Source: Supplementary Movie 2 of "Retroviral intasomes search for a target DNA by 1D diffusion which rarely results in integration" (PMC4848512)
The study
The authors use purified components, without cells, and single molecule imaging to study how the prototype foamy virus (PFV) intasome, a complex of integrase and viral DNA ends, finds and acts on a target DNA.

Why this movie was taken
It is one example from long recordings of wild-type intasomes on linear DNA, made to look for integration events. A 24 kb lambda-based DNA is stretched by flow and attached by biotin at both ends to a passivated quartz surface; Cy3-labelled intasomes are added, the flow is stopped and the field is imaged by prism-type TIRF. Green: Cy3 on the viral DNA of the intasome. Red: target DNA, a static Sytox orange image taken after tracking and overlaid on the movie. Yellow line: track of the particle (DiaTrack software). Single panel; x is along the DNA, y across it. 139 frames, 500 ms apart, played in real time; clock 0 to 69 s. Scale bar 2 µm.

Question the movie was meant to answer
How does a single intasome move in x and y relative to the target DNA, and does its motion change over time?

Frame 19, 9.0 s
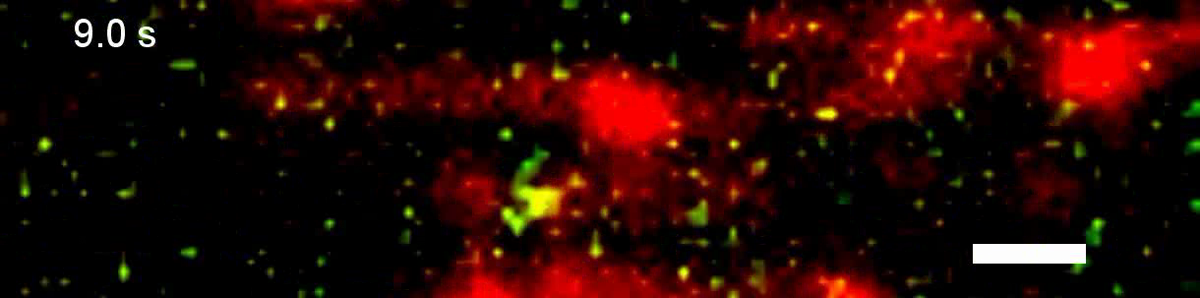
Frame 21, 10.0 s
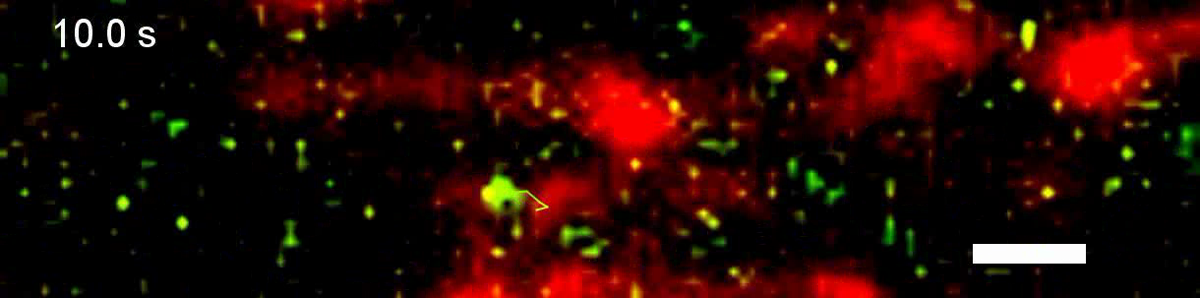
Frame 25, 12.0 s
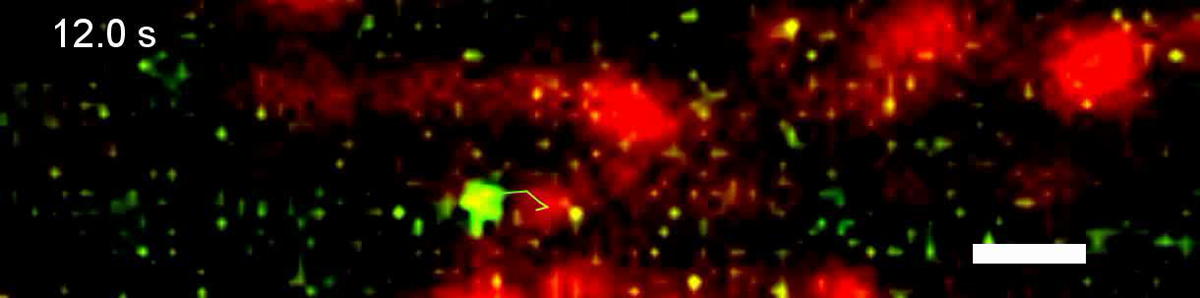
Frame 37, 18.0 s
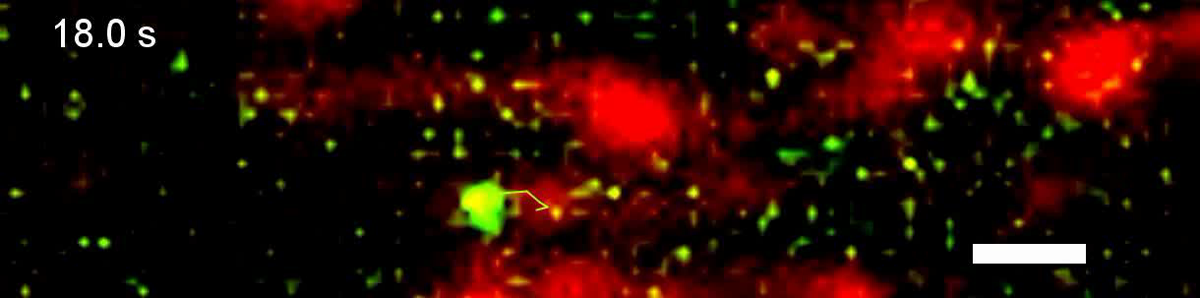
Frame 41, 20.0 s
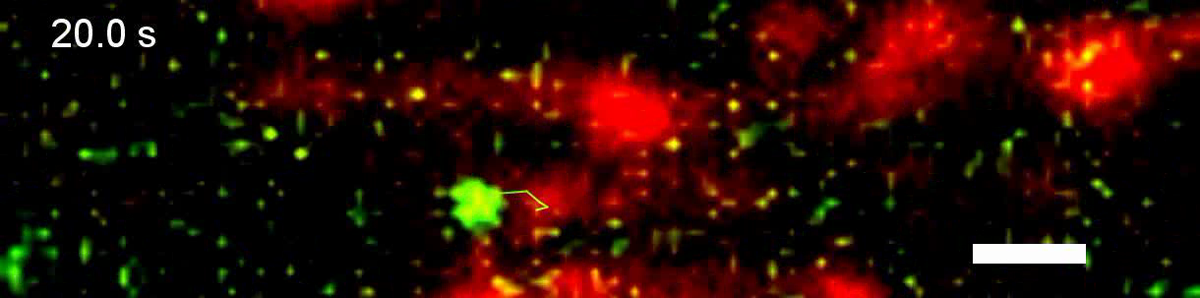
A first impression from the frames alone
The intasome switches abruptly from mobile search to an arrest that lasts to the end of the recording. Seen: steps of up to about 0.6 µm along x, with reversals, end by 10.5 s. Jitter is then about 0.05 µm in x and y, does not grow for about 58 s, and no search resumes. A chance lull in a rough 0.1 µm²/s walk should have strayed by about a micrometre within several seconds. Known: strand transfer gives a very stable product complex, and contacts that cannot react are much shorter on other targets. Inference: integrase passed from a loose contact to a committed one, making this a candidate integration event after sliding. Surface sticking, or capture without chemistry, would look the same.

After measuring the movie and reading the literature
Viral integration complex slides, then stays put
In one film of one virus integration complex, the complex slides along a DNA molecule and then stays at one spot for the last 58 seconds; the authors already present this as a probable one-ended insertion, and the film alone cannot tell insertion from tight binding or sticking.

One intasome, in one movie, slides and then stops. What stopped it is untested: none of the supplied files has dead integrase, an inhibitor, flow or DNA-free quartz, and the motion test that can be run came out null.

Seen: the particle moves from about 10.5 to 8.5 µm with reversals and D near 0.08 µm²/s, like the published search. From frame 24 to 139 it keeps one place, with 40 nm jitter in both axes, near-zero drift and a flat x MSD to 32 s. The arrest site was empty before arrival, and no second bright spot remains after it, so a swap of particles is unlikely, although frame 22 is dim. The particle is present from at least frame 9, earlier than the legend's frame 17.

Inferred: one-ended strand transfer or a retained strand transfer complex leads, at about 40%. At 100 mM NaCl, the longest wild-type search bin is about 18 s and the longest dead-integrase bin about 25 s. A strand transfer complex is extremely long-lived. The count is small: the authors report 3 half-site candidates in 812 searches and draw no mechanism from them.

Several measurements speak against reading the arrest as integration. The authors distinguish integration from sticking by greater y motion, against 2 stuck particles. In the released pixels, y/x is 0.98 (0.83-1.16) and 1.08-1.12 by other centroids, all intervals including 1; Gaussian fits lean towards the authors at 1.05, or 1.19 robustly. Saturation and compression limit this test, so it does not overturn Fig 5a. Movie 1 holds 2 static residences, about 38 and 85 s, with no slide seen beforehand, and 2 looser end stays followed by travel. At low salt even dead intasomes can stay bound for over 200 s, as searches, and I found no salt value for this recording. Blocked PFV complexes can be captured by bridging, and PFV binds nicks and gaps. Capture without chemistry and sticking each keep about 30%.

The source paper is also the nearest known result: its legend names this event and Fig 5b plots it. Nothing new remains except the caution that this movie's pixels do not certify integration.

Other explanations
1) Capture without chemistry (about 30%). For: PFV target capture with strand transfer blocked is virtually irreversible on supercoiled DNA through bridging; PFV intasomes bind nicks and gaps specifically; dead intasomes can stay bound over 100 s at low salt. Against: at 100 mM the longest dead-intasome bin is about 25 s, and those particles are described as searching, not arrested. 2) Sticking to quartz or a DNA-end tether (about 30%). For: nearly equal x and y jitter, site near the streak end, brightening on arrest, and 2 static residences in Movie 1 without an approach slide. Against: Fig 5a shows 2 stuck particles with less y spread than this event in the authors' tracks. 3) Chance lull (<1%). A D128N intasome in Fig 4a dwells about 6 s and leaves, so short lulls prove nothing; 58 s with flat MSD excludes a lull in the measured walk. 4) Particle swap at frames 22-23 (about 5%, overlapping 1 and 2). Frame 22 is dim and later frames brighter, but position is continuous, the site was empty before, and no second bright spot remains. 5) Tracking artefact: rejected, as the kymograph needs no tracker.

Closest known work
Nearest: PMC4848512 (source, opened): same event, same movie, same reading; nothing is left as new beyond my check of the released pixels. PMC6802197 (opened, passages): PFV target capture irreversible and strand transfer complex extremely long-lived, by magnetic tweezers and AFM on supercoiled DNA; no slide-to-arrest track. PMC10624929 (opened, passages): stable PFV strand transfer and specific binding at nicks and gaps by smFRET on short DNA. PMC13020977 (opened, passages): MMTV intasomes on the same kind of 24 kb DNA, lifetime 4.6 s, similar for dead integrase, no concerted integration in 322 searches. PMC6333793 (opened, passages): PFV intasomes aggregate; bulk assays.

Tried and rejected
Elongation of the mean arrested spot in y (variance excess 0.009±0.0035 µm²) as a sign of DNA motion: rejected because 4 of 4 Movie 3 spots fitted are elongated in y by more. Movie 1 jitter as an absolute stuck-particle control: rejected, as display is thresholded and coarse (56 nm/px) and several Gaussian fits failed. Longest-occupied-pixel list in Movie 1: contaminated by clock and scale bar. My first draft gave 0 tight residences in Movie 1; this was too strong and is narrowed above, and its bootstrap claim for the 0.98 ratio has now been run. Durations alone as proof: dropped after viewing the low-salt tails.

